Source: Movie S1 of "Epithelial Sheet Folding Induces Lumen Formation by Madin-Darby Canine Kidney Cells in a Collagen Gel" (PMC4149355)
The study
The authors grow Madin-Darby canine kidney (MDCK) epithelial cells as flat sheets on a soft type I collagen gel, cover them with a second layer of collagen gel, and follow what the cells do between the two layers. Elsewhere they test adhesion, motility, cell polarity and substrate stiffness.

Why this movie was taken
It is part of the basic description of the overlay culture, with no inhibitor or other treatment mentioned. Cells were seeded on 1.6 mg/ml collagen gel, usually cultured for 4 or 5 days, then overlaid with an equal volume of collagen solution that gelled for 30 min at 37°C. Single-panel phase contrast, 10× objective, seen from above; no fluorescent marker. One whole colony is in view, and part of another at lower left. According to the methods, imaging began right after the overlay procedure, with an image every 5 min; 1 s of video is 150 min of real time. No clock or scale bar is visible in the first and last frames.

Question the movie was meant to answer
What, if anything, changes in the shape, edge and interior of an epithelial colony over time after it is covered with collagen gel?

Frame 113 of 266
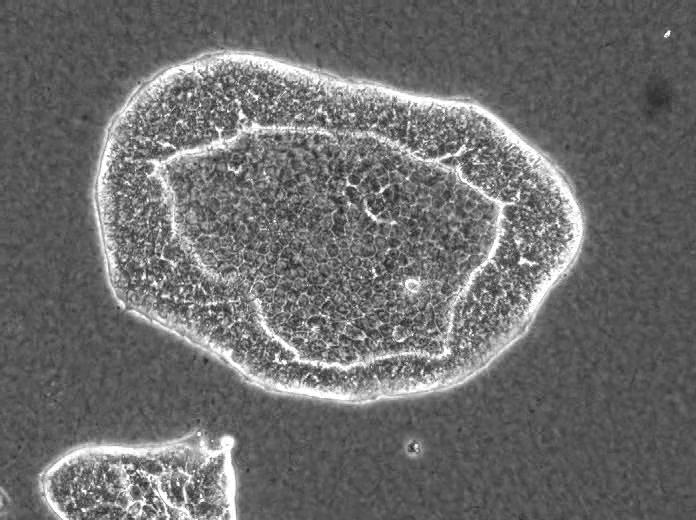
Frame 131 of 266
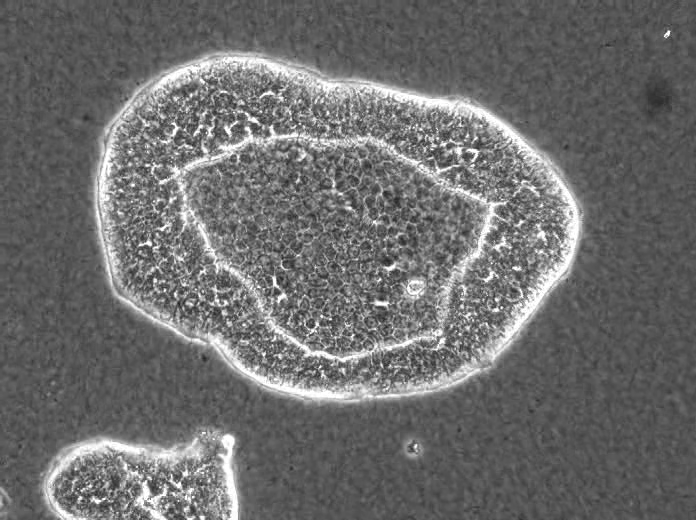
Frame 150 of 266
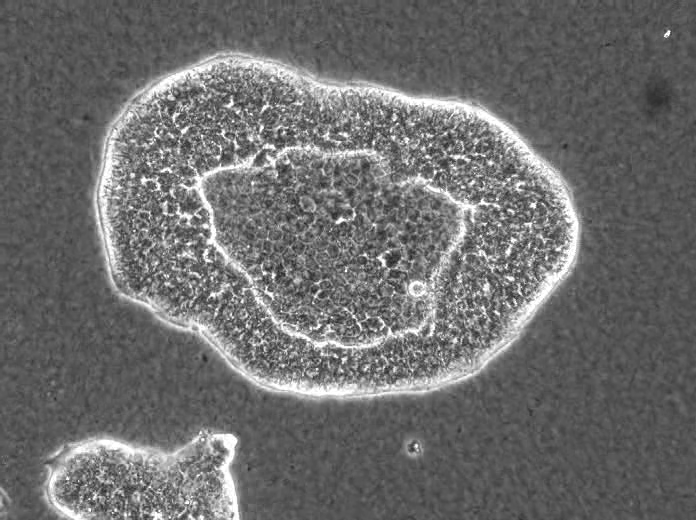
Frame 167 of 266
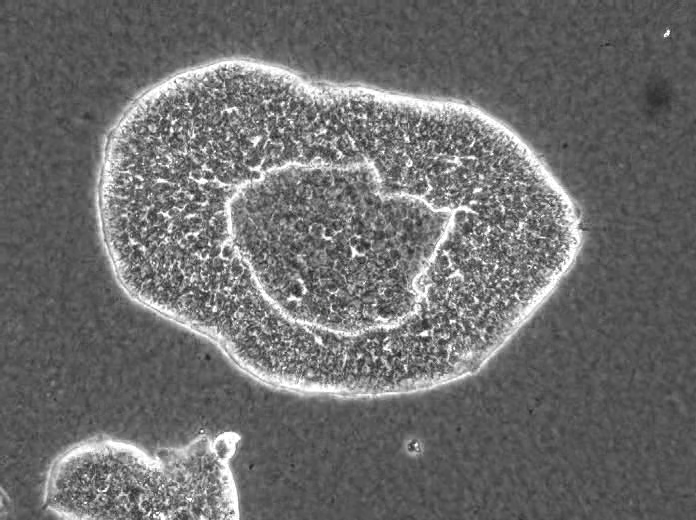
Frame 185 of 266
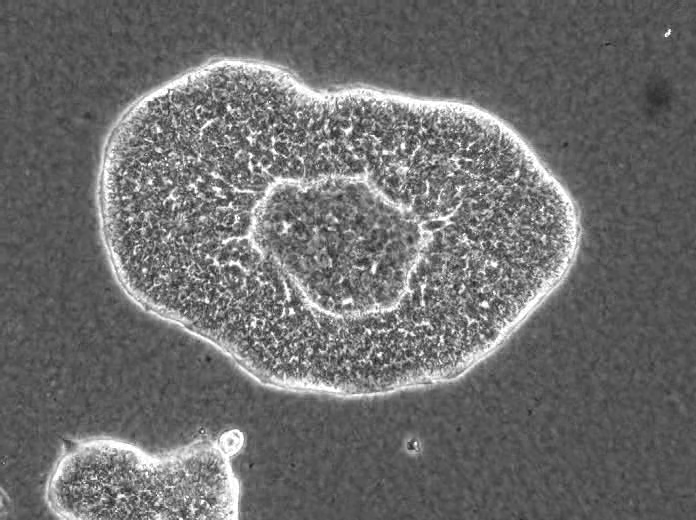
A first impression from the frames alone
Bright seams clear after closure in both colonies, at different absolute times. Seen: branched bright seams fill the main colony's covered band from about frame 113, including outer parts covered hours earlier. They persist until the opening closes near frame 220. They are mostly gone at 233 and absent as a network at 241, with outer branches going first. The neighbour's visible part loses its last uncovered cobblestone around frame 113, carries similar seams to about 136 and is granular by 150. Clearing therefore follows closure by a broadly similar lag in the two colonies, about 100 frames apart in movie time. Inference: clearing is tied to loss of the free edge, not to time since overlay or age of the local layer. Possible causes are release of layer-wide tension or crowding, or a change in fluid flow once the space between the layers is sealed. The seams could be fluid-widened spaces between cells, since MDCK sheets are known to transport fluid. The neighbour is only partly in view, so its closure time is uncertain.

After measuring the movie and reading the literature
Bright seams fade soon after folded sheet closes
When a sheet of kidney cells folds over itself under a gel, bright branching seams build up near the advancing edge and, in the three pieces of tissue followed, became much fewer after the edge closed, at different clock times in each.

No file here lets the cause be tested: no edge was held open or reopened, nothing was imaged in depth with the seams, and no fluid or tension block was applied in the movies measured. What follows is timing in three pieces of tissue.

After overlay, the colony edge folds upwards and moves inwards. Bright branched seams appear in the folded band. The first reader said that they persist until the opening closes and then clear in each colony after its own closure. A drop after closure is seen in 3 of 3 pieces timed, cleanly in 1.

In the main colony the opening closes at about frames 218-222. Seam cover of the band climbs to about 7% and falls to 2.5% by frame 240. Far from the closure point the fall begins at 222-223; half-loss is at 230 with fixed thresholds and 224 with a contrast-scaled one. In the neighbour, half-loss is at 143-144, some 80-86 frames earlier. Both share one focus and one exposure, and the recording changes at frames 53 and 241 lie outside both drops.

Several measurements limit the claim. The outer rim has few seams throughout, and seams thin behind the moving front before closure. The neighbour's edge closes at about 122-132, not 113; most of it is out of view, and its seam cover creeps back later.

In Movie S3 the upper arm of the L falls from 21.7 to 5.1% while the adjoining sheet, still folding, rises from 13.4 to 17.5%. But the L's cover was already falling before closure, its regions include the closing lines, and its lower arm clears last although it closed early. The authors also outline an opening in the upper arm at 8 h, so that lag is uncertain. In S4, viewed only, openings persist at 12 h in the authors' outlines and seams stay.

Why seams fade is inferred. They may be fluid-filled clefts lost as an even lumen forms; the finished L has an open lumen. They may be creases released when the pulling edge disappears; seams become modestly radial near closure, and the edge carries active myosin. A local optical effect of layer height is also possible.

The source paper is the nearest opened work. Its Figs. 2 and S2 include frames with and without seams, but the text read does not mention them; its Discussion was only searched by keyword. The searches found no report of the link.

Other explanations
1. Mechanical release alone: creases from inward pulling relax when the edge disappears (about 35%, inferred). For: radial alignment of seams 0.33 at frames 206-222 against -0.1 to 0.1 at 113-185; active myosin at the leading edge. Against: earlier seams are not radial. Untested. 
2. Optical: layer height or texture changes so phase contrast no longer shows the seams (about 25%). For: one focal plane, no label. Against: a global focus shift is excluded by the two colonies and by the L against the adjacent sheet, which change differently in one field. A local optical change is not excluded. 
3. Fixed time after overlay: contradicted by 3 pieces at about 8, 12 and 19 h; the L is a separate experiment, so the in-field contrast of 12 and 19 h is the stronger evidence. 
4. Age of the local layer: not supported in the 1 colony tested, where areas of different age fall in the same window; outer-first order by eye leaves some room for it. 
5. Seams belong to the front and vanish with it: partly right, since they are densest within 30-60 px of the front and thin behind it. It does not easily explain the fall from 5.8 to 1.7% more than 80 px from the closure point.

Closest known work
PMC4149355 (source, opened): the nearest; same cells and event, with frames with and without seams in Figs. 2A and S2A. Left as new: the measured drop after closure and its different clock times in 3 pieces. PMC8016639 (opened, keyword passages only): MDCK lumens and tubules shaped by soluble matrix; no folding-edge closure or seam clearing in those passages. Abstracts only: PMC8445475 (many small lumens coarsening into one cavity), PMC9050750 (kidney epithelia as fluid pumps), PMC7645651 (stress release in an egg-covering sheet). Four searches; older overlay studies cited by the source were not checked.

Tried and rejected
A first zone measure mixed the front line with the seams and was replaced by one excluding the tracked front; the S3 regions were not corrected in that way. A first front track used a wrong centre; the second followed the visible edge apart from a bottom notch at frames 61-75. The 'near' radius zone of a check was unusable. S4, S5 and S7 were viewed but seam cover was not measured; S2 shows one edge and dims. S6 was not opened, as the five-movie limit was reached.

